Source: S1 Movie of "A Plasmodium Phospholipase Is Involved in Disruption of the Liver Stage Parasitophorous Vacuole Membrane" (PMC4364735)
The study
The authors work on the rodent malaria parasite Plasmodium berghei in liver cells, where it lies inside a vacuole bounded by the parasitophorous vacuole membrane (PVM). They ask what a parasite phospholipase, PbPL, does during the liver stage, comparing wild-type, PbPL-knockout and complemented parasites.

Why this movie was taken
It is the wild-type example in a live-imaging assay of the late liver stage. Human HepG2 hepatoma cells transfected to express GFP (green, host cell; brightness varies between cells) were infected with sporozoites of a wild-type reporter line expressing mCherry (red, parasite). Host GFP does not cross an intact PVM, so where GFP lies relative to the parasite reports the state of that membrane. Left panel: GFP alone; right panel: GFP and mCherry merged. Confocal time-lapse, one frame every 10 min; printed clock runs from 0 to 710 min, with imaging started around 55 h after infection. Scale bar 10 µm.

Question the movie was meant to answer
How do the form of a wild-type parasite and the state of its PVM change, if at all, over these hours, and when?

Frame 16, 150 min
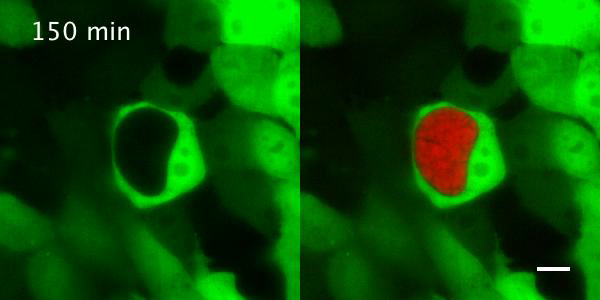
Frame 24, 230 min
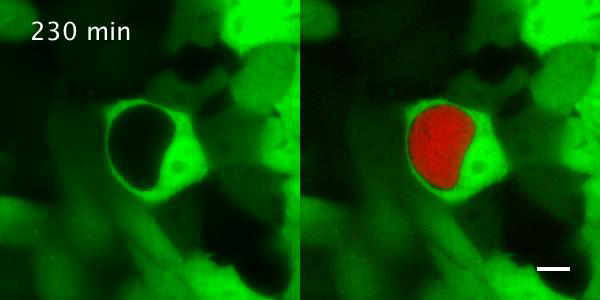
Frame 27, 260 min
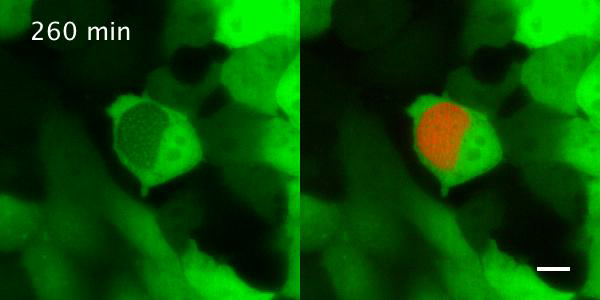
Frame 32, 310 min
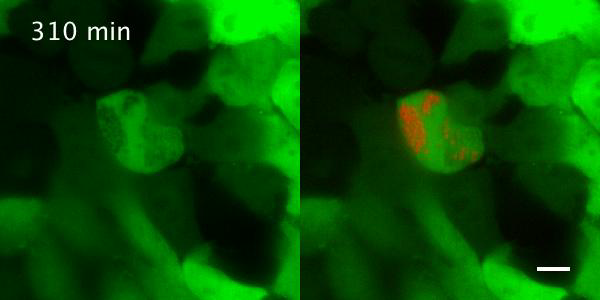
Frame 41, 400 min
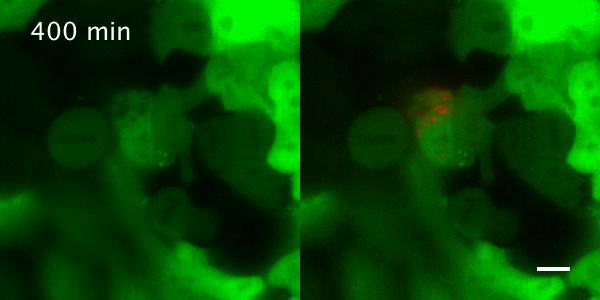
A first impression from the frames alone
Host GFP falls in steps that vacuole dilution may not fully explain. Seen: host GFP, near display saturation until 240-250 min, is clearly dimmer by 260 min although the cell profile contracts. It is dimmer again at 280-300 min, after GFP has already filled the vacuole. Inference: dilution into spaces between merozoites can explain some of the first drop but not the later one, since little new accessible volume should open once GFP is inside. Remaining options are a partly permeable plasma membrane, cytosolic acidification (GFP dims at low pH), proteolysis, a taller cell or a focal shift. Near-saturated display before rupture could hide a still larger drop. PVM failure may thus coincide with a plasma membrane or pH change while the cell still looks closed.

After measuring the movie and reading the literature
Host GFP dims as it refills the vacuole
In one liver cell, the green host protein dims for about an hour after the compartment around the malaria parasites breaks open, and much of this fits the protein spreading into the opened compartment, while the last part is not explained by this movie.

Late in the liver stage the vacuole membrane around P. berghei merozoites breaks and host GFP, until then kept out, enters. The first reader saw host GFP dim then and again later, and argued that the later fall cannot be dilution because GFP had already filled the vacuole.

What cannot be tested here comes first. One plane of 8-bit video gives no total GFP, pH or dye entry. The only other rupturing cell, the complemented one, dims together with its neighbour, so the explanation rests on one cell.

The dimming is real in that cell. Nuclear GFP goes from 235 at 250 min to 191 at 260 and about 160 at 280 min, and the brightest parts from 242 to 142 by 300 min, while reference cells drift much less. It looks like one large drop followed by a decline.

The premise behind the inference fails up to 280 min. GFP over the parasite is 0.57 of that outside at 260, 0.81 at 270 and 0.98 at 280 min, and keeps rising while the cytosol falls. The packed merozoites are spreading apart then. In-plane dilution predicts 0.51-0.78 of the start, depending on merozoite volume; the values are 0.78 at 260 and 0.63 at 280 min.

The knockout cell is the useful control. It contracts with the vacuole intact and its cytosolic GFP stays level, about 180, so contraction alone does not dim it. GFP summed over its slice nevertheless falls, so the smaller slice loss in the wild-type cell, to 0.86 at 280 and 0.78 at 300 min, is no evidence of a leak, and no proof of conservation.

Part of the reader's doubt survives. From 280 to 300 min GFP falls further, 0.63 to 0.53, although inside and outside are nearly level. Dilution reaches that only if merozoites take hardly any room. Focus is the likely cause, since the cell moves and red falls too, but this was not tested, and a strongly gamma-encoded display would enlarge the loss.

A lasting leak is unlikely: GFP remains above the surroundings to the end, and Graewe 2011 reports intact membranes in fresh detached cells. A brief leak or pH change is not excluded.

The source paper uses GFP influx as its readout and shows the dimmer cell in Fig 7A without comment; Figs 5, 6 and S4 do not address it. Graewe 2011 already shows GFP evening out. This is mostly the donor side of a known influx.

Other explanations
Brief or partial plasma-membrane leak of GFP (8%): could give the late part. Against: no green halo seen; GFP at the parasites is 85 at 370 min and 56-64 to 710 min against about 18 nearby, though overlapping neighbours may contribute; fresh detached cells have intact membranes in print. These argue against a lasting opening, not a brief one.
Acid or ion change dimming EGFP (8% as a contributor): possible in principle (established knowledge); no pH readout.
Proteolysis or stopped synthesis (4% within 50 min): not tested; could add to later decline.
Focus or height change (about 60% as a contributor, mainly after 280 min): the cell moves, and red in the same mask falls 678k to 345k at 280 and 217k at 350-360 min region (217k at frames 35 and 37). Red could also be lost from the parasites, so this is weak.
Gain, splice or bleaching as the main cause (under 3%): references drift by at most about 15%, no repeated frames.

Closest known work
PMC3164640 (passages opened), nearest: Graewe 2011, same HepG2-GFP and P. berghei-mCherry assay. Line profiles show GFP first excluded, later even through host cytoplasm and vacuole lumen; fresh detached cells keep membrane integrity by propidium iodide, older ones lose it. Same: GFP mixing. Left as new here: only a time course of the donor-side fall in one cell, and an unexplained late part.
PMC5388802 (passages opened): Burda 2017, blebbing, loss of actin link and of the PIP2 reporter after PVM rupture, membrane integrity said to be preserved. No soluble GFP measurement found.
PMC9113570 (search opening only): vacuole acidification at Toxoplasma egress; other parasite and compartment.
PMC4364735: the source paper.

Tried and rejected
Automatic wild-type masks from frame 32 on spilled into neighbours; clipped by rule, so later frames are weaker. Local ring background rejected because the ring is lifted by the cell's own blur (58, then 30). Reading the slice sum as conserved total was dropped: it falls in the knockout without rupture and depends on display gamma. Automatic knockout masks merged neighbours; replaced by hand polygons. The first version's statement that knockout GFP rises (ring 75th percentile 167 to 195) was narrowed: it drops back to 189 and 173, and host median is flat. Complemented movie as repeat: host 96, 91, 84, 77, 63 at 290-330 min, but upper neighbour 91, 94, 79, 74, 70.

